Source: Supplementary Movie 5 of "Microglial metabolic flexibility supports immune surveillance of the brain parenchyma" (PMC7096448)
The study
The authors use two-photon imaging in living mice and acute brain slices, plus cultured cells, to ask which nutrients microglia use and how fuel supply relates to their process movement and response to damage.

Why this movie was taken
It follows microglia in one field of an acute hippocampal slice from an adult CX3CR1-EGFP/+ mouse, in which microglia express EGFP (shown white on black). Slice imaging was in CA1 stratum radiatum, about 150 µm deep, at 32 °C; live stacks were 30 µm deep (2 µm steps) and displayed as projections. Single panel, about 134 × 140 µm, 1 min per frame, 135 min in total, after an opening title card. At minute 10 the bath is switched to glucose-free solution (sucrose replaces glucose; blue "Aglycemia" label). At minute 90 EGCG (100 µM), used to block glutamate dehydrogenase and so glutamine breakdown, is added (red "EGCG" label). No laser lesion is mentioned for this movie.

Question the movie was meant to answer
What do microglial shape and process movement look like before glucose removal, without glucose, and after EGCG is added?

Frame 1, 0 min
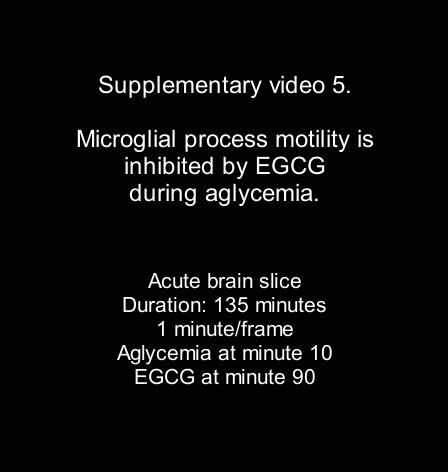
Microglia are the resident immune cells of the brain, and each holds its own territory in the neuropil, here CA1 stratum radiatum, among pyramidal-cell dendrites, synapses and astrocytes. From a fairly stationary soma, a microglial cell sends out branched processes whose tips extend and retract over minutes, sampling the tissue. In other work this surveillance depends on actin remodelling and on a membrane potential set partly by THIK-1 potassium channels. Actin turnover and ion pumping both cost ATP, normally supplied by glycolysis and mitochondrial oxidation of glucose-derived pyruvate.

The experiment asks whether that movement can outlast its main sugar. Without glucose, cells could feed glutamine into mitochondria: glutaminase makes glutamate, and glutamate dehydrogenase converts it to α-ketoglutarate for the TCA cycle. EGCG should block that second step. It has other targets, and neurons and astrocytes in the slice lose glucose and meet the drug too, so an effect on microglia need not be wholly cell-autonomous.

No cell is visible yet: this frame is a title card, giving glucose removal at minute 10 and EGCG at minute 90. Its statement that EGCG inhibits motility is the authors' conclusion; the microglia's baseline shape and movement remain to be seen.

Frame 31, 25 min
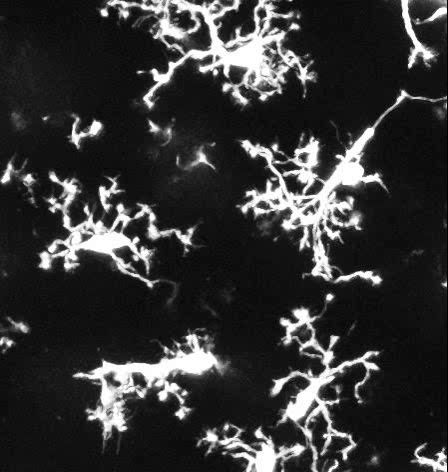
The microglia appear here in a ramified, surveying form, still supplied with glucose: this is the first image after the title card, so it is minute 0 of the recording, ten minutes before the scheduled glucose removal. EGFP fills six somata in or at the edge of the field, each with its own branched arbor and dark neuropil between most of them, consistent with separate territories. Isolated branch fragments probably belong to cells outside the imaged depth.

Many branches end in swollen tips, some bearing hair-like filopodia. In other work, both the larger processes and the filopodia scan tissue through actin remodelling. The arbors are not uniform: one elongated cell carries most of its branches along one flank, and another sends a long, thin process away from its bushy side. Local tissue structure or mild activation from slicing could explain this.

One image shows shape, not speed, so process motility cannot be judged yet. This arbor is the reference for what follows.

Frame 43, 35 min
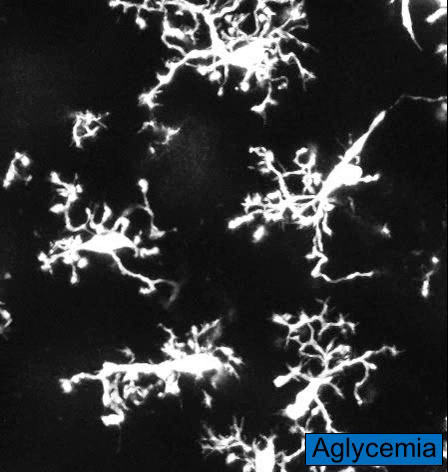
The microglia are surveying actively: their somata stay put while fine branches are rebuilt within minutes. The elongated cell pushes a process from its soma end, advancing roughly 6–7 µm in three minutes and fanning into filopodia by 28 min. It has mostly pulled back by 31 min, and shorter branches then sprout around that pole. The cell to its right gains branches and spiky filopodia, while the cell above it thins its lower bundle but extends a bulb-tipped branch from its flank. Gains and losses across neighbours without a shared target fit undirected, actin-driven sampling, though some branches may simply leave the imaged depth.

Glucose withdrawal is first marked at 33 min, ten images after the first, which matches the scheduled minute 10. Each image is therefore one minute, and elapsed times are best counted in images. The earlier arbors were baseline, with about 19% of the labelled area changing per minute. Two minutes into withdrawal, branches still remodel and the cells remain ramified. That does not yet demonstrate glucose independence: slow washout from the slice, or residual lactate, glycogen and ATP, could still be supporting them.

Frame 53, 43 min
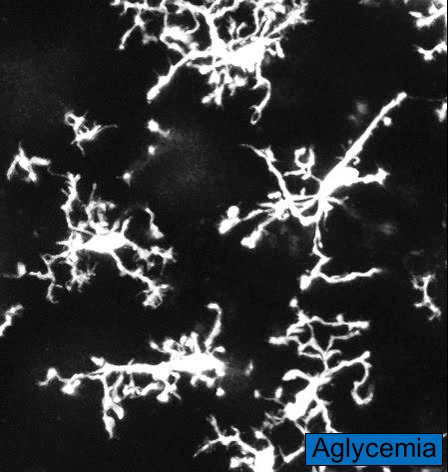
About twelve minutes after glucose withdrawal is marked, the microglia are still surveying: somata stay in place while branches extend and retract. The cell with the long process pushes its thick tip about 7 µm along the line of its thin leading filament, which fades, as though the filament had guided the advance. Its bushy side meanwhile thins to fewer, bulb-tipped branches. The elongated cell raises a hooked branch from its flank, though its sharpening suggests it partly moved into the imaged depth.

The left-hand cell withdraws its bulb-tipped branch early, then extends another toward a neighbouring fragment. The two appear to meet around 41 min and are apart by 43 min, resembling brief contact and withdrawal at a territory border, unless they only overlapped in projection.

Sustained remodelling means actin turnover still has ATP. Glutamine oxidation could supply it, but residual glucose, lactate or other fuels remain possible.

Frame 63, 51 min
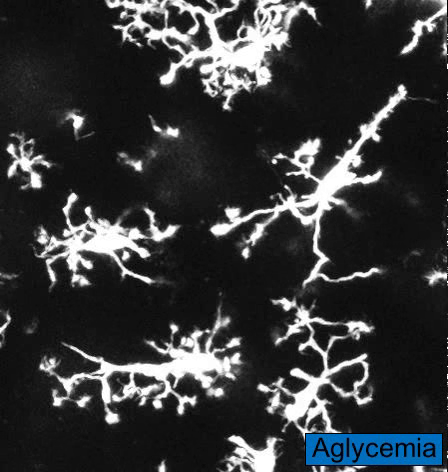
About 22 minutes after glucose withdrawal is marked, the microglia still trade branches while their somata hold position. Within about six minutes, the elongated cell converts a short bulb at its far end into a straight, pointed process roughly 10 µm longer. Meanwhile its hooked flank branch thins to a filament and new bulb-tipped sprouts surround the soma pole. The uppermost cell pulls a bulb-tipped branch back, though some losses could be branches leaving the imaged depth.

The cell with the long process shows that branches can drain and refill without disappearing. One roughly 17 µm branch collapses around 47–48 min, mostly within a minute, but leaves a hair-thin thread along the same path. Meanwhile the filament leading its long process swells over about 12 µm to the field edge by 46–47 min, then thins again by 51 min, leaving the thick tip almost where it began. A thread therefore looks like a track that cytoplasm can enter and leave.

The left-hand cell sheds its spiky filopodia and is left with smoother or bulb-ended branches, probably a local shift in actin organisation.

Retraction without regrowth could signal energy failure, but growth continues alongside it, so ATP supply still appears adequate. The fuel remains unidentified.

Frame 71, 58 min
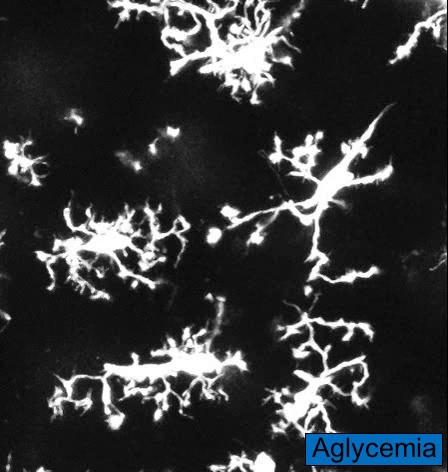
About 30 minutes after glucose withdrawal is marked, the microglia are still rebuilding their arbors around stationary somata. The elongated cell's new pointed process thins by 52 min and is gone by 54 min, so this roughly 12 µm probe was short-lived. The same cell's upright branch near the soma lengthens and forks.

The left-hand cell regains fine branches and spiky projections. Its lower branch grows outward, and its branch facing the neighbouring bulb curls, then sends out a hooked process by 57 min. Its earlier loss of spikes was therefore reversible, which fits local actin reorganisation better than failing energy supply.

The cell with the long process first replaces its leading filament with a tuft of filopodia and advances its tip about 5 µm by 55–56 min. The outer shaft then narrows to a tapered thread, and the tip falls back about 8 µm within two minutes. Cytoplasm probably drains toward the soma, though tilting out of the imaged depth could contribute. Continued growth elsewhere implies usable ATP, without identifying its source.

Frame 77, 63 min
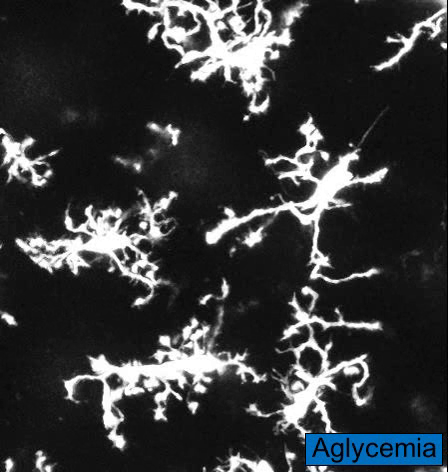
About 36 minutes after glucose withdrawal is marked, the microglia are still shifting branches around stationary somata. The left-hand cell draws in its lower-left branches, mostly after 60 min, while a dense cluster grows roughly 6 µm outward on that flank. Its hooked process pulls back by about 60 min.

The bulb this process faced is continuous with a thickening branch of the cell with the long process. It is therefore probably that cell's branch tip rather than a separate fragment, which strengthens the idea of a border between two microglia. The same cell's long process now loses its thick outer shaft over about 12–15 µm, leaving a thread, which fits continued withdrawal of cytoplasm.

The elongated cell sheds twigs at its far end but extends its descending branch about 7 µm. Its upright branch crowns itself with two bulbs while the shaft beneath them dims. Paired loss and growth within single cells suggests redistribution, and implies that actin turnover remains fuelled.

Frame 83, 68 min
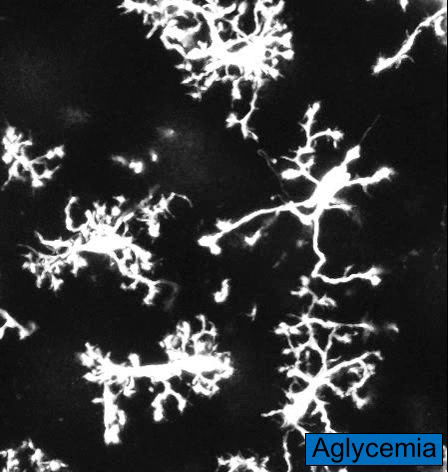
About 42 minutes after glucose withdrawal is marked, the microglia still probe and withdraw quickly. The elongated cell pulls back its hooked far-end process, mostly within about four minutes, then builds a tuft of short branches at the same pole. It also draws in twigs near its soma. The shaft of its upright branch fades by about 65 min while the tip remains as an isolated bulb. Thinning or a shift out of the imaged depth would explain this better than severing.

The uppermost cell turns a looped tip into a forked branch reaching about 7–9 µm farther down. It approaches the hair-thin thread, about 15 µm long, that the cell with the long process has kept since a thicker branch drained around 47–48 min. The thread has held its place for over twenty minutes, so it is more stable than a typical filopodium. The two tips come within a few micrometres without visible contact, compatible with sampling along a shared border.

Regrowth at a pole that has just retracted argues against energetic collapse: actin assembly evidently still has ATP, though its fuel remains unidentified.

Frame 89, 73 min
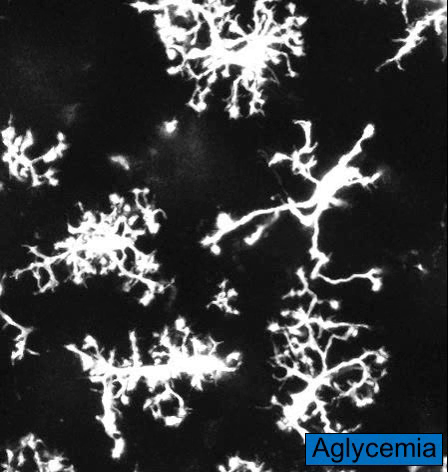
About 48 minutes after glucose withdrawal is marked, the microglia still extend and retract branches around fixed somata. The uppermost cell's forked branch reaches the cell with the long process's thin filament around 70 min, at least in projection, then pulls back roughly 9 µm by 73 min. This resembles brief contact and withdrawal at a shared border, though one approach cannot prove repulsion.

Meanwhile the cell with the long process pushes a bulb-tipped arm about 7 µm along the line of its remaining thread, mostly after 70 min, while its upper branch shortens. That again fits a thread acting as a track that cytoplasm can refill.

The elongated cell raises a straight branch about 8 µm long from mid-shaft and curls a lower fork into a near-closed loop. The bulb left by its upright branch sprouts a spiky tuft, further weakening the severing explanation. About 18% of the labelled area still changes each minute, much as before glucose was removed, so local actin assembly has ATP and shows no progressive slowdown so far.

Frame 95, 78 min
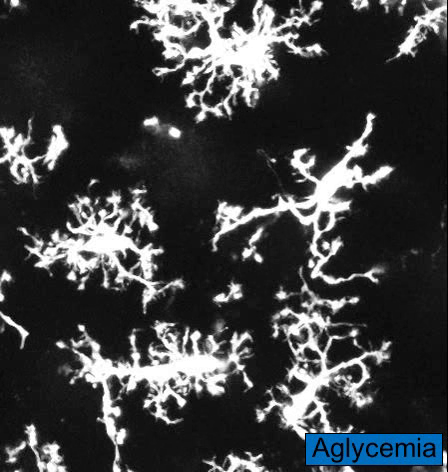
About 54 minutes after glucose withdrawal is marked, the microglia keep reshaping their arbors around fixed somata. The elongated cell turns the rounded end of its soma pole into a fan of separate branches, mostly after 75 min. Its descending branch lengthens past the field edge while its shaft thins, so existing cytoplasm may be stretched along it. The near-closed loop opens again, showing it was transient.

The left-hand cell draws in its lower-left branches but converts one bulbous tip into a fork, with one arm pointing toward the elongated cell. The cell with the long process curls in its upper branch, by roughly 8 µm, mostly by 75 min, while a flank branch grows about 4 µm. The uppermost cell extends a branch about 6 µm. Across the field, gains have outpaced losses since about 62 min, and the labelled arbor area is now roughly a quarter larger.

Bulbs therefore look like interchangeable growth states, perhaps local reserves of membrane and cytoplasm, rather than signs of degeneration. Remodelling implies usable ATP still; whether glutamine provides it awaits EGCG.

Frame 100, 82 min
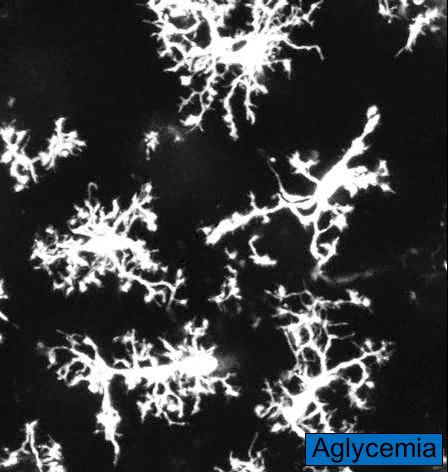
About 59 minutes after glucose withdrawal is marked, the microglia still remodel quickly around fixed somata. The uppermost cell opens its netlike lower branches into separate descending processes, one reaching roughly 7 µm farther, mostly after 80 min. The elongated cell undoes its recent fan, leaving a blunt soma pole by 81–82 min; nearby haze suggests that some branches left the imaged depth rather than retracting. Its flank bulbs meanwhile flatten and split into small forks, and its far end spreads into thin, curved branches. Such bulb-to-branch conversion supports bulbs as reserves for new protrusions.

The cell with the long process gathers its forked tip into a thick, blunt end, while splitting another branch into prongs. Its lower horizontal process blurs and fades in place, favouring a shift in depth over withdrawal.

Growth still accompanies loss, so actin remodelling remains fuelled before EGCG, but shape changes alone cannot reveal whether glutamine provides the ATP.

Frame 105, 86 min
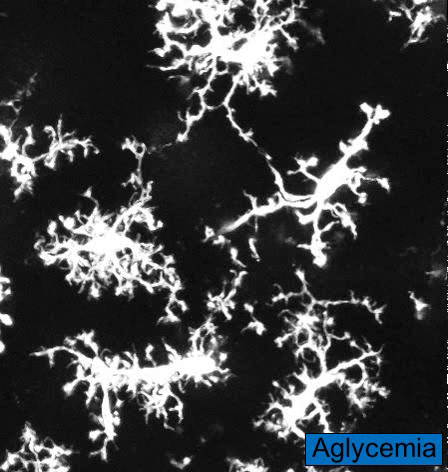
About 64 minutes after glucose withdrawal is marked, the microglia extend their arbors into the gaps between them, with somata still fixed. The uppermost cell sends a descending branch roughly 8 µm farther, mostly by 84 min, until it meets the thin filament of the cell with the long process. The filament's base then thickens. Because this filament is the remnant of a branch that drained more than half an hour earlier, the old path is probably being refilled. The two remain aligned or touching, at least in projection, through 86 min. The earlier approach here ended in withdrawal, so contact does not always trigger prompt retraction.

The left-hand cell raises a branch about 13 µm toward another thread near the uppermost cell. That structure sharpens from haze, so some of this gain is probably a depth shift. The elongated cell rebuilds a tuft at its soma pole.

The cell with the long process forks its upper bulb, supporting the reserve idea, while its lower arm narrows behind a nearly separate tip. Such fast, long extension shows no energy shortage before EGCG, though the fuel remains unidentified.

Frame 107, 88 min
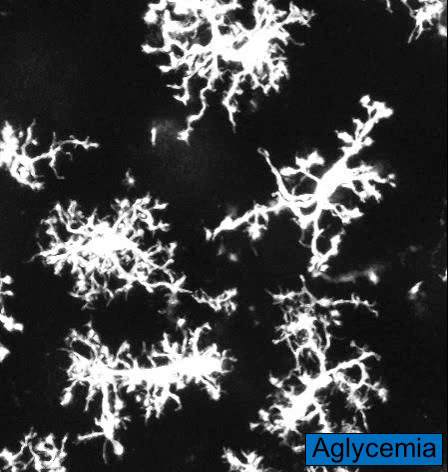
The microglia still change their arbors around fixed somata, but the last minute cannot all be read as motility. Between 86 and 87 min the cells alter gradually; by 88 min all of them differ at once, about twice the usual change for one image. The left-hand cell's tall upper branch is reduced to an isolated bulb, several fragments vanish, and the blurred lower arm of the cell with the long process sharpens. A change of focal depth explains this better than a burst of synchronous remodelling.

One retraction starts before that jump. The uppermost cell's descending branch parts from its neighbour's filament by 87 min, opening a gap of about 4 µm, and lies about 10 µm back by 88 min, while the filament holds. The later part of that loss may be depth, but the lasting contact was also followed by withdrawal, consistent with border sampling.

The left-hand cell's lower-right branch now lines up with the isolated fragment beside it. That fragment began as the tip of the elongated cell's upright branch, so this is probably another meeting between neighbours. EGCG is not yet marked, so these losses cannot be assigned to it.

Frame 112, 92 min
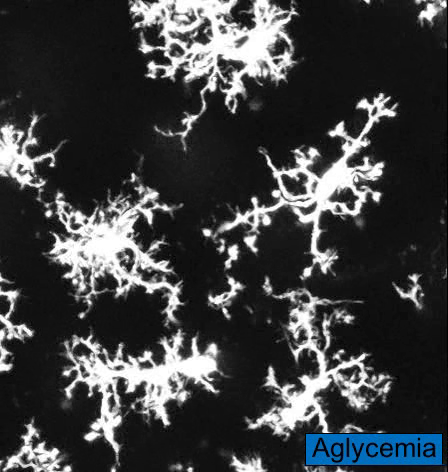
About 71 minutes after glucose withdrawal is marked, the microglia still redirect branches quickly around fixed somata. The left-hand cell's lower-right branch parts from the neighbouring fragment by 89 min, then turns down and grows roughly 10 µm into the gap above the elongated cell, mostly by 91 min. The alignment was therefore another brief meeting, at least in projection. Meanwhile a chain of bulbs appears between the fragment and the lower arm of the cell with the long process. The fragment started on the elongated cell's upright branch but now lines up with another cell, so which of them owns it is uncertain.

The uppermost cell's descending branch sprouts a thin side filament about 8 µm long, mostly after 91 min, while a second branch pulls back. The cell at the left edge thins its outer process before withdrawing it by about 9 µm.

Changes are gradual and opposite in different cells again, which fits ongoing, ATP-dependent sampling. EGCG is still unmarked, so this remains a pre-drug reference.

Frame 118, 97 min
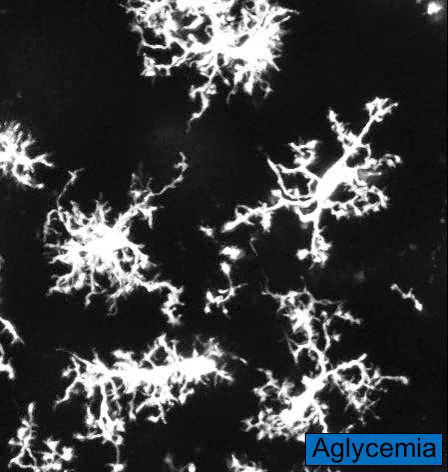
About 77 minutes after glucose withdrawal is marked, the microglia still reassign the space between them, with somata fixed. The uppermost cell draws its descending branch back about 6 µm. Its thin side filament is gone by 94 min, though it vanishes in one image in which several arbors change together, so depth may explain that loss. The left-hand cell lengthens a single slender process by roughly 14 µm toward the vacated area, mostly after 94 min. It sends another toward the left-edge cell, which has pulled back its own outer processes. Both advances occur beside neighbours that retreat, consistent with territory tips sampling freed space, though attraction or contact repulsion is unproven.

The cell to the right of the elongated cell raises a hair-thin thread toward the beaded chain; the thread is interrupted by 97 min. Some tufts, including those at the elongated cell's hazy pole, may also partly reflect the depth shift within 94 min.

Progressive growth over successive minutes still indicates usable ATP, with EGCG not yet marked.

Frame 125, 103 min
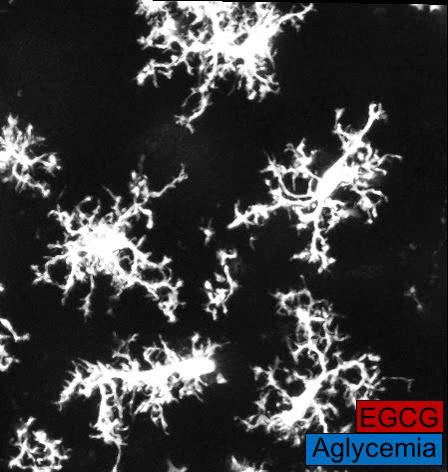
EGCG is first marked at 99 min, exactly 80 images after glucose withdrawal, as scheduled. Over the next four minutes the microglia keep remodelling around fixed somata, with no arrest yet. The uppermost cell splits its descending tip into a fork and lengthens an upper side branch by about 5 µm, visible by 102–103 min. The cell with the long process spreads its lower bulb into several prongs. The elongated cell raises a forked sprout while its soma pole becomes blunt.

The cell to its right thins a bulb-tipped side process into a hooked thread without drawing it back, so cytoplasm probably drains from it. The isolated fragment beyond that cell, near the field edge, began fading before the label, so EGCG need not explain that loss.

About 16% of the labelled area still changes each minute, as just before the drug. EGCG may not yet have reached cells about 150 µm deep, and existing ATP could briefly outlast a metabolic block. These minutes therefore neither support nor refute glutamine dependence.

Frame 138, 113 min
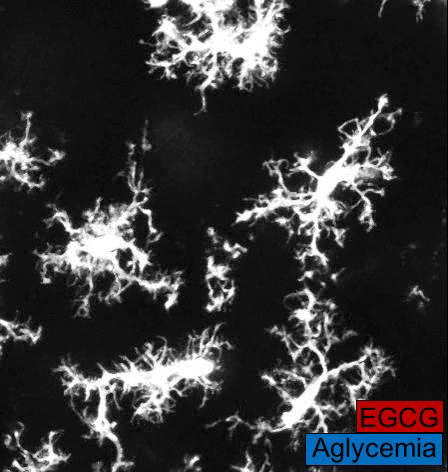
About 17 minutes after EGCG is first marked, the microglia still move around fixed somata, but their branches are becoming finer and more thread-like. The left-hand cell loses its slanting slender process by 106 min, then raises a thin, partly interrupted one from the same flank by 112 min. The cell to the right of the elongated cell extends a thread about 9 µm from its soma pole, mostly after 108 min. The elongated cell grows hair-like sprouts there, while its descending shaft thickens, so cytoplasm can still refill a thread.

The cell with the long process thins its side branches from about 108 min and curves some into loops. The uppermost cell loses its forked tip and retracts roughly 5 µm. Across the field, the brightest, thickest parts shrink more than the arbor as a whole, as thinning branches would.

This shared trend contrasts with earlier mixed changes. It could be an early EGCG effect that favours filopodia-like protrusions over bulbs, but several arbors change together between 103 and 104 min, so a depth shift probably contributes. Continued growth means ATP supply has not collapsed.

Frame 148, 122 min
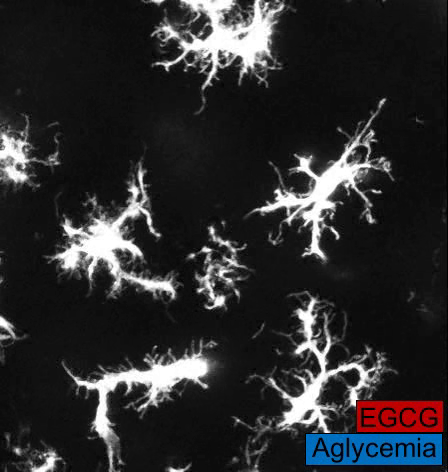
About 27 minutes after EGCG is first marked, the microglia are simplifying their arbors: fine side branches disappear while somata and main shafts remain. Labelled arbor area falls by roughly 30% in these ten minutes, with losses outpacing gains nearly two to one. The elongated cell sheds twigs along both flanks and reduces its far-end tuft to one tapered prong, mostly between 116 and 120 min, while its descending shaft thickens. The left-hand cell draws in its lower branches, and the cell with the long process loses side loops. Cytoplasm probably drains back into the larger shafts.

The uppermost cell's descending branch thins to a filament, but its tip, so restless before, holds nearly the same position throughout, so protrusion is slowing as well. Loss outweighing growth across neighbours fits falling ATP once glutamine oxidation is blocked. The change is gradual over successive images, so no sudden depth shift explains it, but EGCG's other targets, drug effects on neurons and slow drift remain possible.

Arrest is incomplete: the isolated fragment keeps growing branches and spreads into a wider net, mostly after 119 min.

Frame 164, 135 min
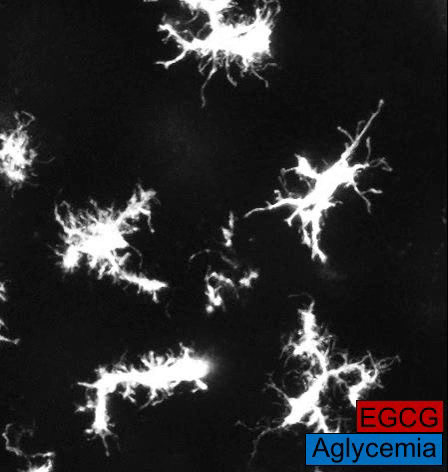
By the end, about 43 minutes after EGCG is first marked, the microglia have smaller, simpler arbors around fixed somata, and loss now reaches larger branches. The left-hand cell shortens its upper branch by about 8 µm, mostly by 126 min. The left-edge cell drops the side branches at the end of its outer process, whose tip then holds while the process fades to a faint thread by 135 min. The elongated cell loses its far-end prong and pulls in its descending shaft, mostly after 133 min. The main tips of the uppermost cell and the cell with the long process barely move, unlike before the drug.

All cells change at once between 125 and 126 min, when most of the isolated net disappears before returning as separate pieces, so part of these losses is probably depth shift. After that, gains and losses balance, but at less than half the absolute turnover seen when EGCG was added. Short bulbs and dense fine filaments still form on the two lower cells, so actin assembly has not stopped.

Microglia thus kept surveying without glucose but slowed and simplified after EGCG, consistent with glutamine supplying ATP. Prolonged aglycemia, off-target drug effects and altered neurons remain alternatives.

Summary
Microglia tile CA1 neuropil into territories and sample them by extending and retracting processes from fixed somata, which requires ATP-fuelled actin remodelling. The recording begins at the 25-min label, after the title card, and each image is one minute. Glucose withdrawal is marked ten images later (33 min) and EGCG 80 images after that (99 min), exactly as scheduled. Before withdrawal the cells were ramified, and about 19% of the labelled area changed per minute. Without glucose, remodelling continued for the full 80 minutes at 16–19%: individual branches moved about 7–14 µm, bulbs became forks, branches drained to threads that could refill, and tips met and parted between neighbours. Arbor area rose by about a quarter between 62 and 78 min. After EGCG, remodelling at first continued, then branches became thread-like by 113 min, side branches disappeared by 122 min, and arbors were compact by 135 min. Over those 43 minutes arbor area fell about 40% and the area changing per minute fell about 60%, or from 16% to 11% of the shrinking arbor. This fits microglia oxidising glutamine when sugar is absent and losing ATP when that route is blocked, but neither ATP nor fuel use was imaged.

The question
The movie answers this largely. Before withdrawal, over ten baseline minutes, microglia were ramified and motile. Without glucose they stayed ramified and kept moving at a similar rate, as the frames at 58, 78 and 97 min show; this part is clear. After EGCG, arbors simplified and movement slowed, best seen by comparing 97 with 135 min and in the near-still main tips from 113 min onward. Movement did not stop completely. The steepest loss, between 113 and 122 min, was gradual, so the abrupt depth shifts at 88, 94, 103–104 and 125–126 min do not account for it. The cause is less certain. This is one field, EGCG has other targets (PMC6526618), and no EGCG-with-glucose control is shown. The paper's Supplementary Movie 4 shows ramified, motile microglia after a comparable time without glucose and without EGCG, which argues against aglycemia alone, although it ends before the full aglycemic time reached here. The movie supports glutamine dependence without proving it.

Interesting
First, arbors gained branches during aglycemia (62 to 78 min). Microglia may actively raise surveillance when glucose falls, or respond to altered neurons or slice ageing. I am fairly sure of the gain, which was gradual, and less sure of its cause. Branch tracing against time-matched glucose controls, with and without blocked neuronal activity, would test it.

Second, after EGCG large processes stalled while hair-like filaments persisted (135 min). Filopodia may need less ATP or be controlled separately; in other work, cAMP promotes filopodia. I am fairly sure of the pattern, though depth shift could exaggerate it. Faster imaging with ATP and cAMP sensors would help, as would a rescue with cell-permeable α-ketoglutarate.

Third, one branch collapsed around 47–48 min but left a hair-thin thread that held its place for more than 40 minutes and thickened again at 86 min. Neighbouring tips met this thread and later withdrew, after minutes at 70–73 min and after a longer pause at 84–88 min. Such threads may let microglia keep a claim on territory at little cost, and the withdrawals could be contact repulsion. I am confident of the thread, less of its role, since projection can mimic contact. Two-colour mosaic labelling with three-dimensional tracking, and actin and microtubule markers in the thread, would test it.

